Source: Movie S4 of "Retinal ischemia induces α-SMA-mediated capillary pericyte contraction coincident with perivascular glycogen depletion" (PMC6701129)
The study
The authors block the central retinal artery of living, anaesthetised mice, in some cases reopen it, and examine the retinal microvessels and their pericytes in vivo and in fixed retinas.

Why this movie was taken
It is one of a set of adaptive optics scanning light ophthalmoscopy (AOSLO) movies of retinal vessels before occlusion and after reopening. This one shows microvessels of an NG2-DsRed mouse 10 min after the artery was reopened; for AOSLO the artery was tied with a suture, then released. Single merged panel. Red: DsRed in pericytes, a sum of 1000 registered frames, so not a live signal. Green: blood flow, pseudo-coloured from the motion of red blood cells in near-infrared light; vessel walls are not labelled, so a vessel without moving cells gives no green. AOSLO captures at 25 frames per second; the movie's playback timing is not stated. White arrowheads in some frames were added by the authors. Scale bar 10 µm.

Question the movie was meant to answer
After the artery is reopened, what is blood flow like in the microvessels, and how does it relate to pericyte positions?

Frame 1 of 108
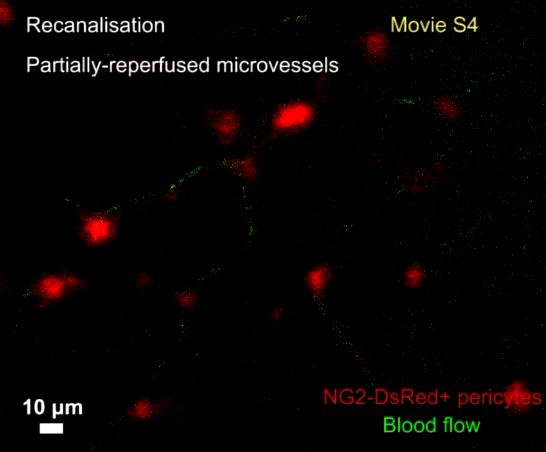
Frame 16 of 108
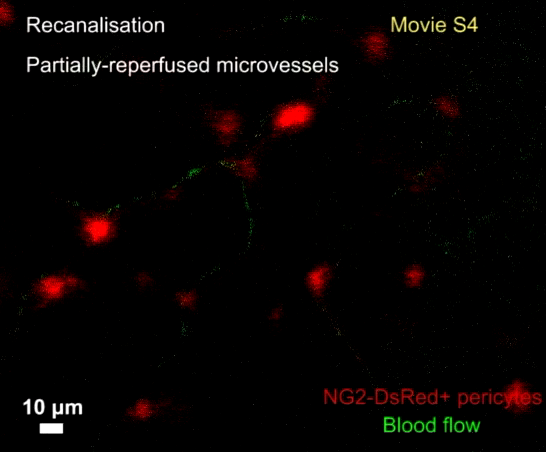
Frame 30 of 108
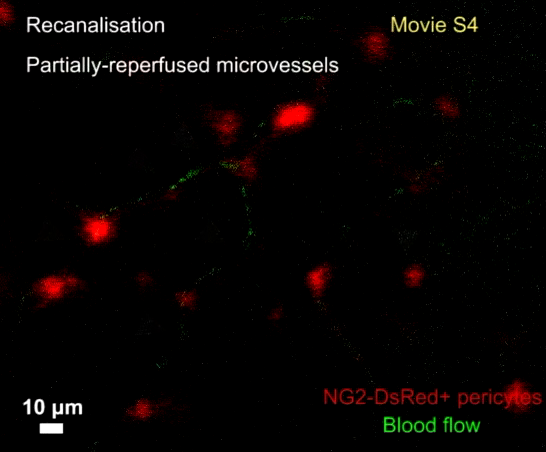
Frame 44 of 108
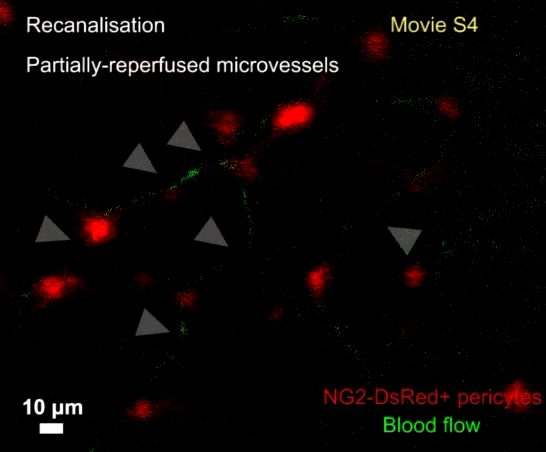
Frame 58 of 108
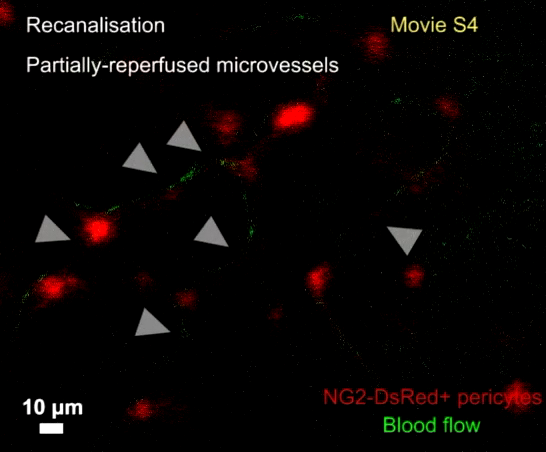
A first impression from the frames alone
Traffic at the junction seems too steady for the dark gap beside it to be a block. Seen: flow signal lies over the junction pericyte in nearly every sampled frame, and the side branch refills repeatedly. The gap just before the junction stays almost empty, and the only other visible arm, toward the bright upper pericyte, carries only rare specks. Established: at a junction without storage, cells entering must equal cells leaving. Inference: if these are the only three arms, most cells must cross the marked gap, so it is a segment where cells are hard to see (fast and thin in a narrow lumen, or dipping out of focus) rather than a plug. The alternative is a fourth, unseen vessel joining from another depth. An arrowhead at an apparent flow stop could therefore mark a passable vessel, so motion contrast may overcount blocks.

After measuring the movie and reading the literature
One marked "stall" shows a faint flow thread
One dark stretch of retinal capillary that the authors marked as stalled holds a faint, centred trace of moving blood cells, and a darker stretch occurs before any ischaemia, so darkness in this kind of movie does not by itself prove a block; whether cells truly cross was not directly measured.

The tests that would settle this, a line scan across the gap, a depth stack and a plasma dye, cannot be run on this file. No single cell was followed across the gap, so passage is inferred.

After the artery was reopened, the authors arrowed short dark stretches of capillary and called them stalls. The first reader argued that one, just left of a junction pericyte, must be passable because traffic at the junction is steady and the other arm is sparse.

The steady traffic is real. The file holds 54 different images, and bulge, junction and side branch are lit in all 54. The gap, about 6.5 µm long, has 4-6% of its neighbours' signal but is not empty. A faint ridge lies on its axis, stronger than all 300 randomly placed copies and present in both halves of the movie. It spans the gap in 8 of 54 images, against none off-axis, and the gap is dark in 19 of 54. Fig. 3c shows the same faint line. Light spreading from the flanks is unlikely, given the distances.

The reader's accounting does not hold as stated. The third arm is lit in every image farther out, and near the junction is as dim as the gap, though its own gap shows no thread. Brightness cannot be balanced like flux, flow direction is unresolved, and a hidden arm is plausible because mouse retinal vessels often connect between layers.

A better argument lies upstream. For about 48 µm left of the gap no branch is visible, yet signal persists. The nearest known study, PMC8842443, reports that one stuck cell halts a whole branch, which then vanishes from the motion map. A hidden branch or jiggling cells could rescue a block, and the two sides of the gap do not co-vary.

Movie S2, before ischaemia, has one longer, darker gap between lit ends. Its own thread is weak (p = 0.023), so it shows only that such gaps occur without ischaemia.

The result does not clear every arrow. Of six arrowed gaps, three show a clear thread, one a weak one and two none.

My reading: cells cross this one gap (75-80%). Why it is dim, focus or narrowing, is untested. A thin stream would fit the authors' wider account, slowed or stalled flow. Table S1 lists no AOSLO stall counts, so their numbers are unaffected. The limit of motion contrast is known; this is one concrete case.

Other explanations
1. Thin stream through a partial constriction, the authors' wider view: about 35% as the cause of dimness. For: recanalised diameters 2.86 vs 3.53 µm. Against: nearest soma 16 µm away (processes could reach); too dim to size. Compatible with passage.
2. Focus or vessel angle: about 45% as the cause of dimness. For: S2 gap before ischaemia; mouse vessels often dive between layers. Against: no depth data.
3. Full stall throughout the movie: about 15%. For: 94-96% signal drop; arrowhead; 35% of images dark; no transit delay. Against: centred ridge, lit unbranched flank. A brief intermittent stall is not excluded.
4. Hidden fourth vessel: about 25%, not exclusive. For; an isolated spot near (237,133). Against: no continuous fourth arm seen.
5. Third arm supplies the side branch: about 30%, not exclusive. For: far part lit in 54 of 54 images. Against: its own gap shows no ridge (p = 0.25). Flow direction unresolved, so the claim that most cells cross the gap is not established.
6. Optical or compression bleed: about 10%. Against: distance, random-copy test, Fig. 3c. For: some ends decay slowly.

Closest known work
Nearest: PMC8842443 (opened). Mouse AOSLO; a stalled capillary vanishes from motion contrast yet stays visible in phase contrast; one stuck cell halts a whole branch; stalls about 1.5% of segments. Same: motion contrast set against real perfusion. Differs: no ischaemia, no partial dark gap. What is left as new: a faint thread measured inside one arrowed post-ischaemic gap, and one pre-ischaemic gap in the same set.
PMC6516827 (opened): motion contrast as temporal SD; flux conserved at an arteriolar branch within 8.9%. Same: the flux test wanted. Differs: larger vessels.
PMC9560536 (opened): OCTA misses slow capillary flow. Same caveat, other instrument.
PMC11613998 (opened): axial connecting vessels in mouse retina; no stall test.
PMC6701129: the source (opened).

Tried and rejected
Lagged correlation between arms: no usable peak; bulge-junction r = 0.04. Kymographs for streaks: only a fixed spatial pattern, mean correlation 0.80. Brightness as flux: rejected because of clipping, depth and reflectance. Extending the claim to all arrowed gaps: rejected, 2 of 6 show no ridge and 1 only a weak one. The third-arm gap shows no ridge. A stronger S2 control: its ridge is weak (0.26, p = 0.023), so S2 shows that gaps occur without ischaemia, not that cells cross them. One kymograph script failed and was rerun.

